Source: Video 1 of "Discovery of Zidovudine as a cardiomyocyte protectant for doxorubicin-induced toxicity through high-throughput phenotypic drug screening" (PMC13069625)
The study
The authors make cardiomyocytes from the human embryonic stem cell line H1 in a chemically defined system, purify them with lactate medium, and use them to screen approved drugs against doxorubicin-induced damage.

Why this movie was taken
If it is Video 1, it belongs to the basic description of these cells before the screen, alongside marker staining, electron microscopy and calcium recordings. It appears to be transmitted-light, phase-contrast-type imaging, single panel, with no fluorescent marker; the colours do not report a molecule. No drug treatment or electrical stimulation is stated for Video 1. The frames carry no treatment label or clock, and the frame interval is not given. Scale bar 100 µm.

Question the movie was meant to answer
Do the cultured cells show contractile movement, and if so, where in the field and with what timing?

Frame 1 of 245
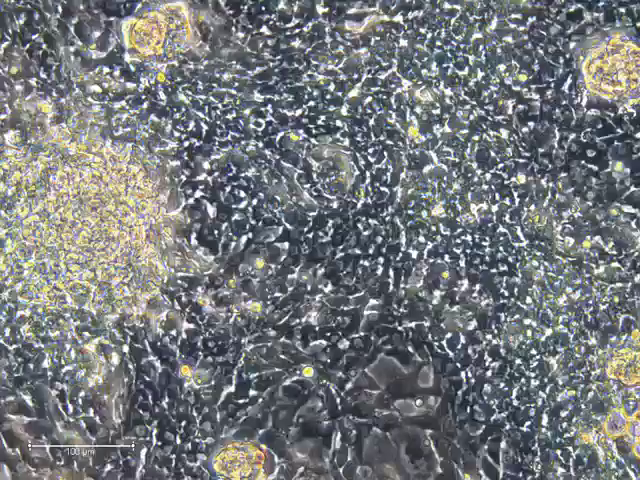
The culture is a crowded, nearly continuous sheet of cells, probably cardiomyocytes derived from H1 embryonic stem cells. Packed cell bodies are outlined by bright phase edges. The sheet piles into a thick mound on one side, and compact, refractile clusters roughly 50-60 µm across sit on or in it. Below the centre, a few broad, thin cells have spread flat; they may be non-muscle cells or well-spread myocytes, which shape alone cannot settle. Small, isolated bright spheres are probably dead or detached cells.

In other work, such immature cardiomyocytes beat without a stimulus: their membranes drift to threshold, helped by pacemaker current, spontaneous calcium release and weak stabilising potassium current. Calcium entering through L-type channels triggers more release from the sarcoplasmic reticulum, sarcomeres shorten, and calcium reuptake lets them relax. Gap junctions pass the excitation on, so coupled cells contract nearly together.

The movie tests whether that machinery produces movement here, and whether the whole sheet or only patches take part. Cells without working sarcomeres could still be tugged by contracting neighbours. This single frame shows a dense, attached culture, with most cells in contact and so positioned to couple; it cannot show whether they are contracted or at rest, or whether they beat at all.

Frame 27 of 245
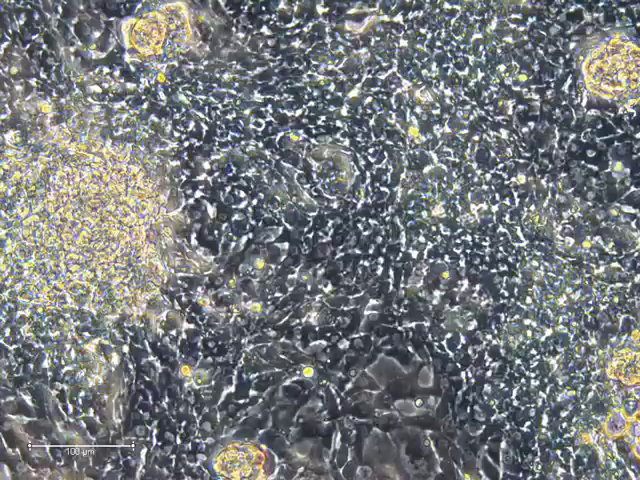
The sheet stays mechanically quiet over this interval: cell borders, the edge of the thick mound, the refractile clusters and the thin spread cells below the centre all hold their positions, with no shortening followed by recoil. Slight sharpening of fine texture without displacement is probably video compression, not cell activity.

This stillness does not mean that the cells cannot beat. If the movie plays at an ordinary video rate, the stretch lasts about a second and could fall within the rest between slow spontaneous beats. In that phase, cardiomyocytes elsewhere keep cytosolic calcium low through reuptake into the sarcoplasmic reticulum and export by the sodium–calcium exchanger, so few cross-bridges form while the membrane drifts toward threshold. Quiescent cells, or twitches too small to see against the firm substrate, would look the same. These frames therefore give a probable resting reference against which any later pull can be judged.

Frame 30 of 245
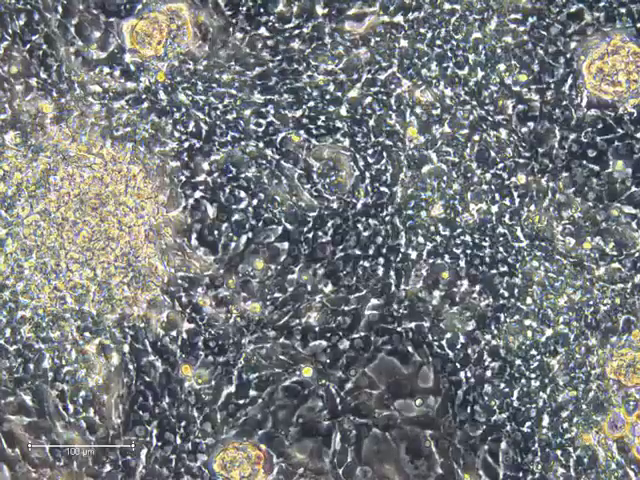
The sheet beats: within these three frame steps nearly the whole field contracts. A little under half of the shortening is present at frame 28 and almost all of it at frame 30. Displacements are small, about 0.5 µm typically and 1-2 µm at the strongest places, and neighbouring regions move in different directions, so this is many cells shortening toward local centres rather than drift of the dish. The thick mound draws in from all sides toward its own middle, so it contains contracting muscle. Cells near the paired refractile cluster beyond the mound's upper edge pull toward it from both sides. The flat cells below the centre barely move.

In cardiomyocytes generally, an action potential lets calcium in through L-type channels, released calcium binds troponin and cross-bridges shorten the sarcomeres; none of that chemistry is imaged here. Movement across the field within about two frames fits cells that are electrically coupled. On rigid dishes, monolayers of related cells also show shortening that varies from place to place, although their action potentials match (PMC9299844), because stronger cells stretch weaker, anchored neighbours.

The strip between mound and cluster moves first, toward the cluster, while the mound has barely begun to narrow. That could mean earlier activation there or just a softer, faster-yielding patch.

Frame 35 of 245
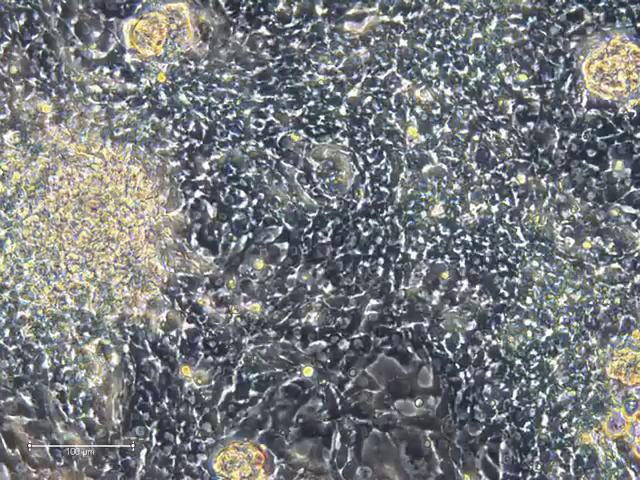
The sheet holds its contraction and then starts to relax. Shortening stays at its peak from about frame 30 to frame 33, then falls to roughly three quarters at frame 34. The mound lets go sooner than the rest: about half of its inward pull is gone at frame 34, while the flatter sheet beyond it, including cells near the whorl, is still largely pulled in.

A plateau and then a partial release fit a calcium transient passing its peak, as reuptake into the sarcoplasmic reticulum and export by the sodium-calcium exchanger let cross-bridges detach. Those steps are known from other work and are not reported here. The mound's earlier release could come from faster calcium clearance. It could equally come from mechanics, since a thick aggregate less tightly bound to the dish can be pulled back by its stretched surroundings. Cells just above the mound reverse direction in this period, drawn back toward it after first being pulled away, as expected when neighbours with unequal timing or strength tug on one another.

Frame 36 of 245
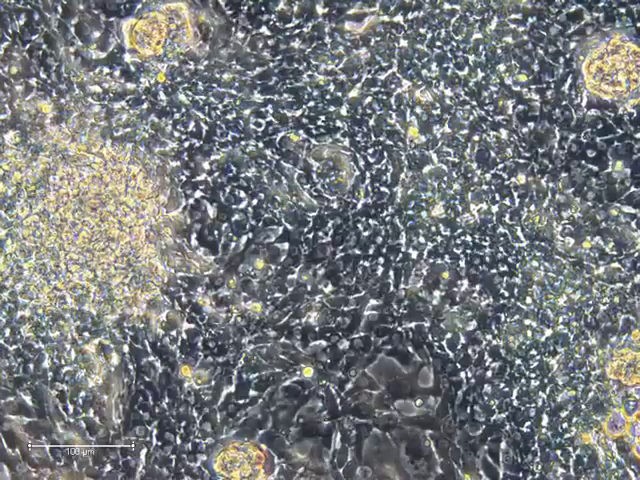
The sheet relaxes sharply in this single frame step, the main recoil of the beat. Shortening across the field drops from roughly three quarters of its peak to about one third. The mound spreads back outward, the cells near the paired refractile cluster move apart, and the attached spheres flanking the whorl return most of the way. The flat cells below the centre, which hardly moved during the pull, hardly move now.

The return follows the pull in reverse, place by place, so it is the elastic recovery of the same deformation and not a new movement. Cross-bridges are probably detaching as calcium is cleared, while titin, the stretched neighbours and the adhesions to the dish restore length. The step looks abrupt partly because image content is refreshed only every second frame or so, so the true speed of relaxation cannot be read from it. Shortening stayed above half of its maximum for about six frames, from frame 30 to frame 35.

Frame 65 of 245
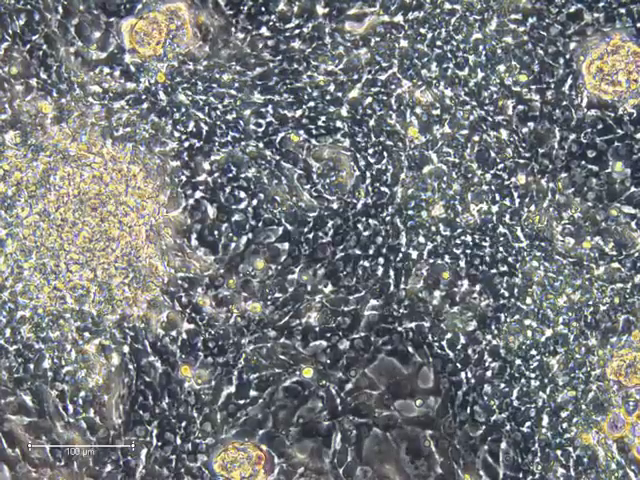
The sheet finishes relaxing, rests, and begins its next beat just before this interval ends. The last third of the shortening left after frame 36 fades gradually over about 25 frames, so the fast recoil is followed by a slow return to resting length. Slow calcium removal or viscous give in cells and matrix would produce such a tail, although video encoding that updates quiet regions late could stretch it.

During the pause the cells probably sit in diastole, with few cross-bridges attached, while pacemaker cells drift toward threshold. At frame 64 the strip between the mound and the paired refractile cluster again moves first, toward the cluster, and the field as a whole reaches about a quarter of the previous beat's shortening. The mound itself has hardly begun to narrow. This is the same order as at frame 28, which makes a fixed site of earliest movement more likely than chance. It may lie near where excitation enters the field, but mechanics alone could also set the order. The first signs of the two beats are 36 frames apart.

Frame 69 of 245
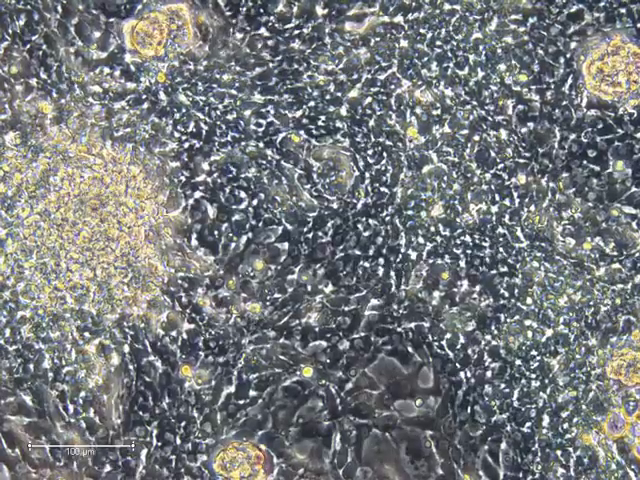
The sheet contracts across nearly the whole field for a second time. Shortening jumps to about nine tenths of its maximum at frame 66 and peaks near frames 68-69. The mound narrows by about one and a half per cent across its width. The cells on the far side of the paired refractile cluster from the mound move 1.5-2 µm toward it, and the cluster is drawn about 1 µm the other way. The attached spheres flanking the whorl approach each other by only about 0.6 µm each, the whorl's core stays nearly still, and the flat cells below the centre hardly move. The whorl is therefore not the main centre of contraction.

The pattern of displacement is almost identical to that of the first beat. The same cells shorten and the same cells are stretched each time, which argues for a coupled layer driven by one recurring excitation. It also argues against a video-encoding artefact, which would not produce opposed movements that repeat in place. The main pulls, at frames 30 and 66, are 36 frames apart. Because the dish holds most cells in place, a micrometre of travel says little about how much force they make.

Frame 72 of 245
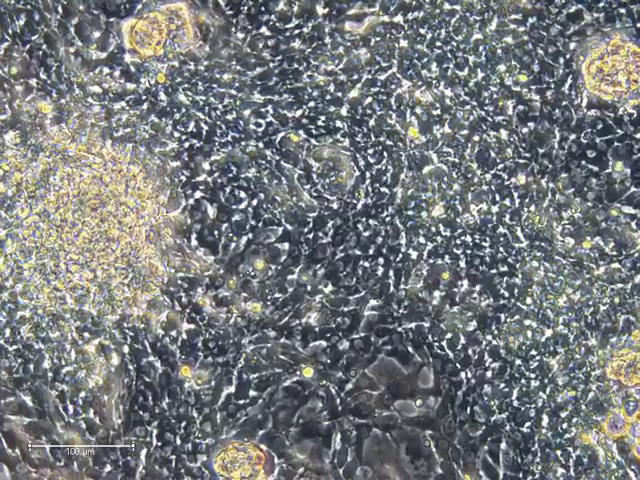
The sheet relaxes from its second beat. Shortening falls to about three quarters at frame 70 and to under one third at frame 72, and the cells retrace the movements of the pull. The mound again lets go first, having lost nearly half of its inward displacement at frame 70, while the sheet around the whorl is still about three quarters shortened. By frame 72 the mound has spread back, the cells beside the paired refractile cluster have moved apart, and the spheres flanking the whorl have nearly regained their spacing.

This is a full pull, hold and recoil, and it matches the relaxation at frames 34-36 in both order and size. Calcium is probably being cleared and cross-bridges are detaching, though only the mechanical result is visible. The mound's earlier release on two successive beats makes a stable local difference likely, either in how its cells handle calcium or in how firmly it is held to the dish. The recoil comes 36 frames after the last one.

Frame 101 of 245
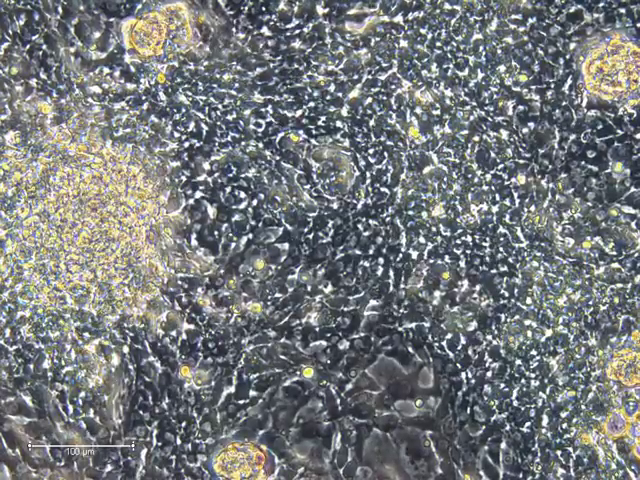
The sheet recovers its resting length and pauses between beats. What remains of the shortening after frame 72, a little under a third, is released slowly until about frame 100: the mound, the cells by the paired refractile cluster and the spheres flanking the whorl all creep the last fraction of a micrometre back. No second pull interrupts this, so each excitation produces one twitch with no extra beat.

The cells are probably in diastole, with cytosolic calcium low and pacemaker cells drifting back toward threshold. The two relaxations share the same fast and then slow course. The slow part may be late calcium removal or viscous recovery of a layer stretched against its adhesions, though lagging video updates could lengthen it. The cells return to the same relative positions, so the beats do not rearrange the layer.

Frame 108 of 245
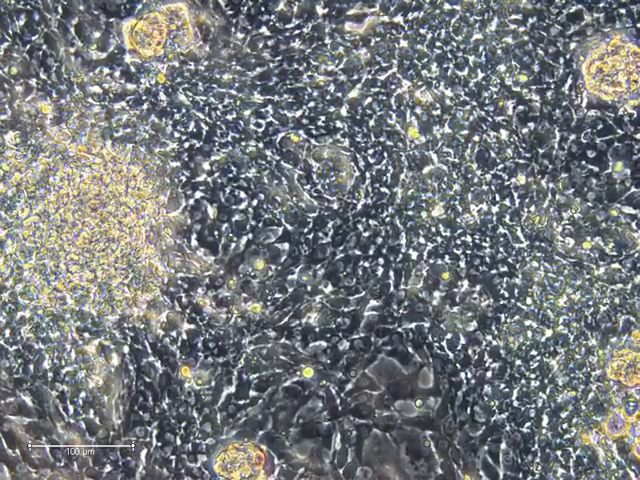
The sheet completes its third beat within this interval. Nearly the whole field shortens at frame 102, reaching over four fifths of the maximum in one step, peaks at frames 104-105, is still largely shortened at frame 106 and has recoiled by frame 108 to about one third. The mound draws in from all sides, cells converge on the paired refractile cluster, and the spheres flanking the whorl approach each other by just over half a micrometre each before parting again. The flat cells below the centre stay almost still.

The main pull again comes 36 frames after the last. A repeating, field-wide twitch of this kind fits coupled cardiomyocytes answering a regular pacemaker. If the file plays at 30 frames per second in real time, the rate would be about 50 beats per minute, or 0.8 Hz, inside the 0.74-1.85 Hz reported for spontaneously beating clusters from human embryonic stem cells (PMC6773847). That conversion rests on an unknown frame interval. The mound once more lags slightly on the way in and leads on the way out, so its twitch is the shorter one.

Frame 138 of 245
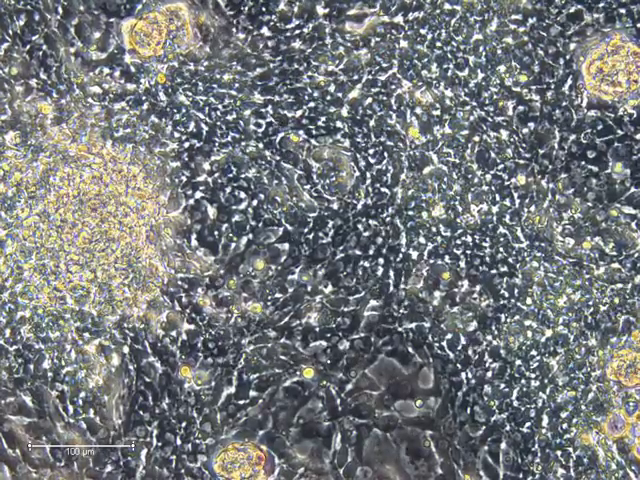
The sheet rests between beats for the whole of this interval. The third of the shortening left at frame 108 is released slowly, mostly within the first ten frames or so, and by the end the mound, the cells beside the paired refractile cluster and the spheres flanking the whorl are back at their resting spacing. No region twitches on its own, neither the mound nor the refractile clusters nor the flat cells, so the field falls silent together as it contracts together.

That shared silence is what electrical coupling predicts: a patch with its own pacemaker and poor gap-junction contact would be expected to beat out of step now and then. Cells are probably in diastole, with calcium low and the leading cells drifting toward threshold. The three earlier main pulls were 36 frames apart, which would put the next at frame 138. The sheet has not yet contracted by then, so this cycle is already as long as the others or slightly longer.

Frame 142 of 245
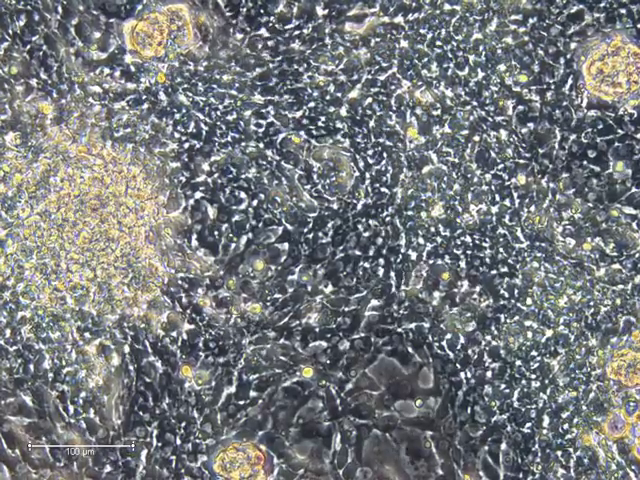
The sheet contracts for a fourth time, again across nearly the whole field. At frame 140 shortening reaches almost nine tenths of its peak in one step, and it is complete at frame 142. The mound narrows from all sides, and the paired refractile cluster and the cells on its far side converge by about 1 and 1.5 µm. A tight pair of patches below and beyond the whorl also pull toward each other. The spheres flanking the whorl approach by about half a micrometre each, and the lower spheres near the mound shift by a similar amount. The flat cells below the centre barely move, so they are non-muscle cells, poorly activated ones, or simply too firmly spread on the dish to be displaced.

The pull comes 38 frames after the last, slightly longer than the earlier 36. Its spatial pattern is nearly the same as before. Repeated shortening toward the same centres probably reflects where muscle is thickest, best aligned or least tightly anchored, while cells between those centres are stretched.

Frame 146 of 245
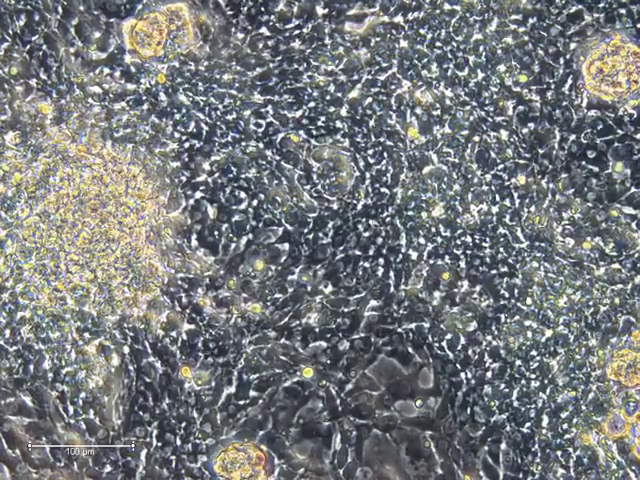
The sheet relaxes from its fourth beat. Shortening is still above nine tenths at frames 144-145, then falls to under two fifths in the step to frame 146. The mound, slightly ahead at frame 144, spreads back outward. The cells beside the paired refractile cluster move apart, and the spheres flanking the whorl return by a few tenths of a micrometre. The flat cells below the centre remain nearly still.

As in the earlier beats, every region retraces its own path, so this is passive and elastic recovery as cross-bridges detach, probably while calcium is pumped back into the sarcoplasmic reticulum and exported. Shortening stayed above half of its maximum for about six frames, the same as before. At 30 frames per second that would be roughly a fifth of a second, but without a known frame interval neither twitch length nor rate can be given in seconds. The abruptness of the step is also limited by how often the video refreshes its content.

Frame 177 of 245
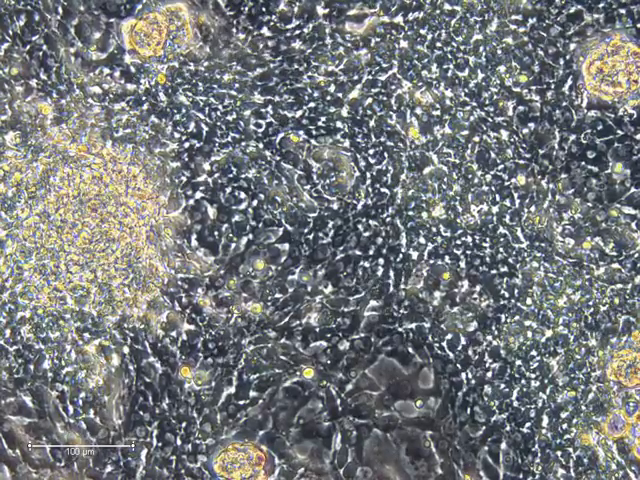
The sheet stays relaxed between beats through this interval. The remaining shortening after frame 146, just under two fifths, is released slowly until the mound, the paired refractile cluster's surroundings and the spheres flanking the whorl reach their resting positions. No part of the field twitches alone.

This is probably the diastolic pause, with cytosolic calcium low and pacemaker cells drifting back toward threshold. The main pulls so far began at frames 30, 66, 102 and 140, at intervals of 36, 36 and 38 frames, so the next was due near frames 176-178. It has not begun by frame 177, which adds to the hint that the cycle is lengthening. A change of a frame or two is close to the resolution of the recording, so this is not yet firm.

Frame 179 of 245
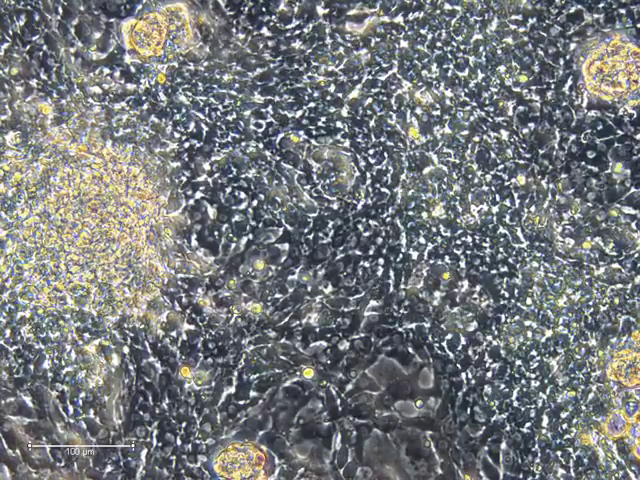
The sheet stays at rest over these two frame steps. The mound, the paired refractile cluster, the spheres flanking the whorl and the flat cells below the centre hold their spacing, and even the strip between mound and cluster, which moved first at frames 28 and 64, shows no early pull.

The pause is now 39 frames from the start of the last beat, longer than any earlier interval. The pacemaker cells are probably still short of threshold. Spontaneous beating depends on a slow diastolic drift set by several small currents and by calcium cycling, so a slightly slower drift delays the next beat. A delay this small is a slowing, not a missed beat.

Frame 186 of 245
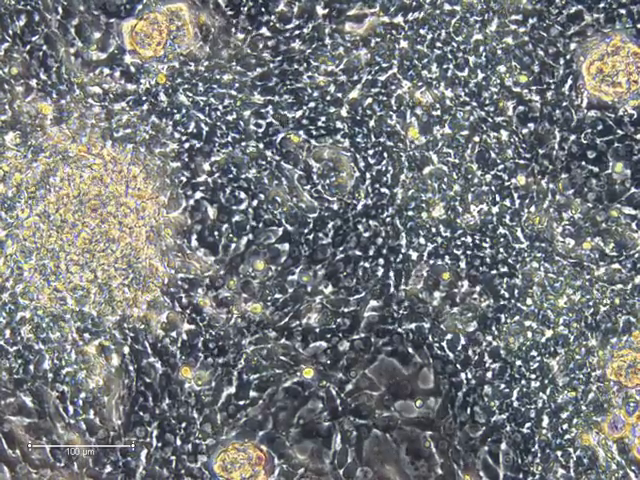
The sheet beats a fifth time, and the whole cycle falls within this interval. Nearly all of the field shortens at frame 180, to almost nine tenths of its peak in one step. It peaks at frames 182-183, begins to release at frame 184 and recoils by frame 186 to about one third. The mound draws in from all sides and again releases earlier than the rest. Cells converge on the paired refractile cluster by 1-1.5 µm, while the spheres flanking the whorl move by about half a micrometre each and the flat cells below the centre barely move.

The beat has the same size and pattern as the earlier ones, so contraction has not weakened. Its main pull comes 40 frames after the last, against 36, 36 and 38 before. A steadily lengthening cycle is hard to reconcile with a stimulator set to a fixed rate, provided the frames are evenly spaced, and fits cells paced from within. In these human cells beating slows as temperature falls (PMC10098744), so cooling on the microscope stage is one possible cause, but nothing here reports temperature.

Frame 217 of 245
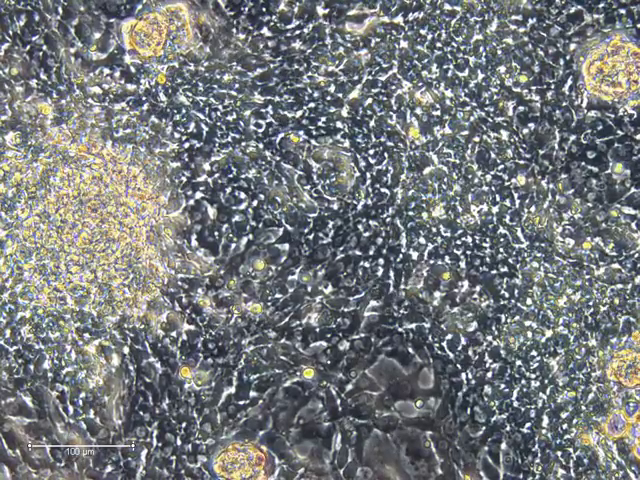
The sheet relaxes fully and stays at rest until the end of this interval. The third of the shortening left at frame 186 is released slowly, as after each earlier beat, and the mound, the paired refractile cluster and the spheres flanking the whorl settle back to their resting spacing. No extra or local beat appears anywhere, although twitches of the usual size would be easy to detect against this quiet background.

The cells are probably in diastole, with calcium low and the leading cells drifting toward threshold. The mound's silence now is a true rest and not inactivity, because it narrowed in each of the five beats. The last interval between main pulls was 40 frames, so if the slowing continues the next should arrive at about frame 220 or a little later.

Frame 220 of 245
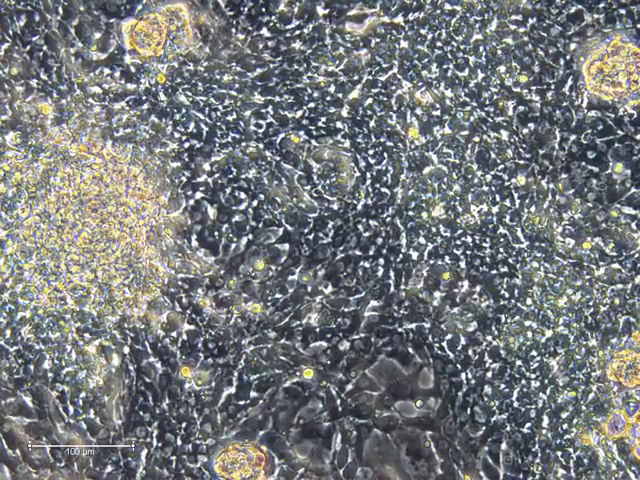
The sheet begins its sixth beat. At frame 218 the strip between the mound and the paired refractile cluster moves about half a micrometre toward the cluster, and cells on the cluster's far side move toward it by a similar amount. The field as a whole reaches about a quarter of its usual shortening and holds there through frame 220. The mound has hardly begun to narrow, and the flat cells below the centre are still.

This is the same first stage seen at frames 28 and 64, in the same places. The cells there may be excited first, shorten faster, or simply be freer to move than the mound. Motion alone cannot separate these: in sheets of related cells, excitation spread in one direction while contraction started at several sites at once (PMC7511828). The stage appears to last about three frames, which may be partly a delay in the video's refresh. In the third and fifth beats no such early step was caught, probably because the first recorded image already fell later in the pull.

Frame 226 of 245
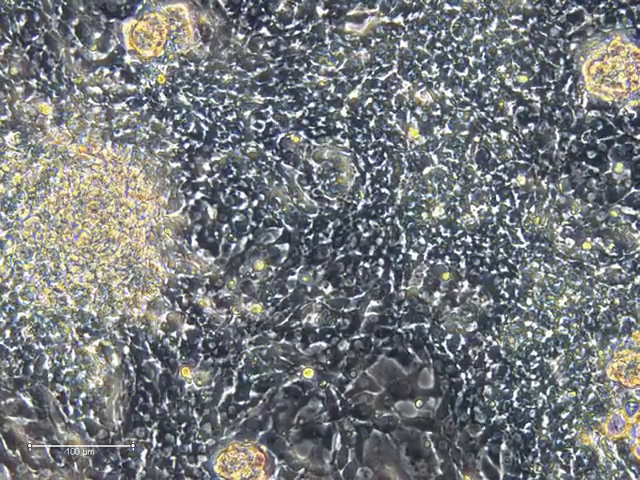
The sheet carries its sixth beat through to relaxation. The main pull comes at frame 221, with shortening at nine tenths, and peaks at frames 222-223. Release starts at frame 224 and recoil brings it down to about one third at frame 226. The mound narrows from all sides after its late start, and again lets go first. As it shortens, the strip above it, first drawn toward the paired refractile cluster, is pulled back toward the mound. The spheres flanking the whorl move by about half a micrometre, and the flat cells below the centre hardly move.

This reversal in the strip shows two neighbouring groups of muscle pulling on the same cells at slightly different times. Rigid dishes favour such multiphasic movement, because stronger cells shorten while anchored weaker neighbours lengthen (PMC9299844). The beat is as large as the first and has the same pattern. Its main pull comes 41 frames, and its recoil 40, after those of the fifth, so the slower rhythm is kept.

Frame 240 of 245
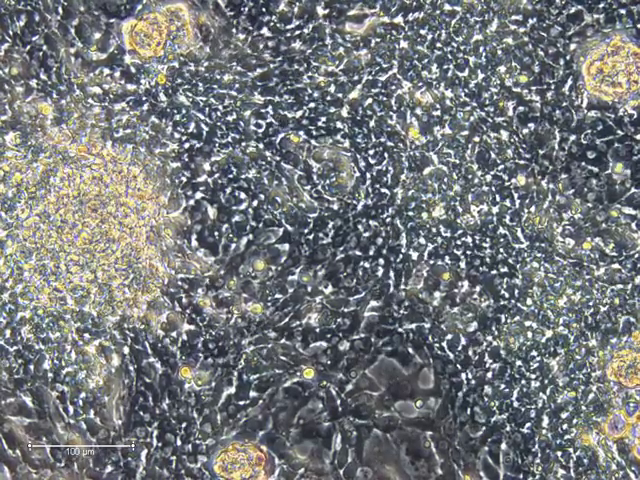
The sheet relaxes and stays at rest through this interval. The last third of the sixth beat's shortening is released slowly, and the mound, the paired refractile cluster, the spheres flanking the whorl and the sheet beyond it return to their resting spacing. No further pull or local twitch appears.

The cells are probably in diastole, with calcium cleared, cross-bridges mostly detached and the pacemaker cells drifting toward threshold. No beat has been dropped: six field-wide contractions have followed one another with one pause between each. The intervals between main pulls have grown from 36 to about 41 frames, so the next would fall at about frames 260-262, after the movie ends.

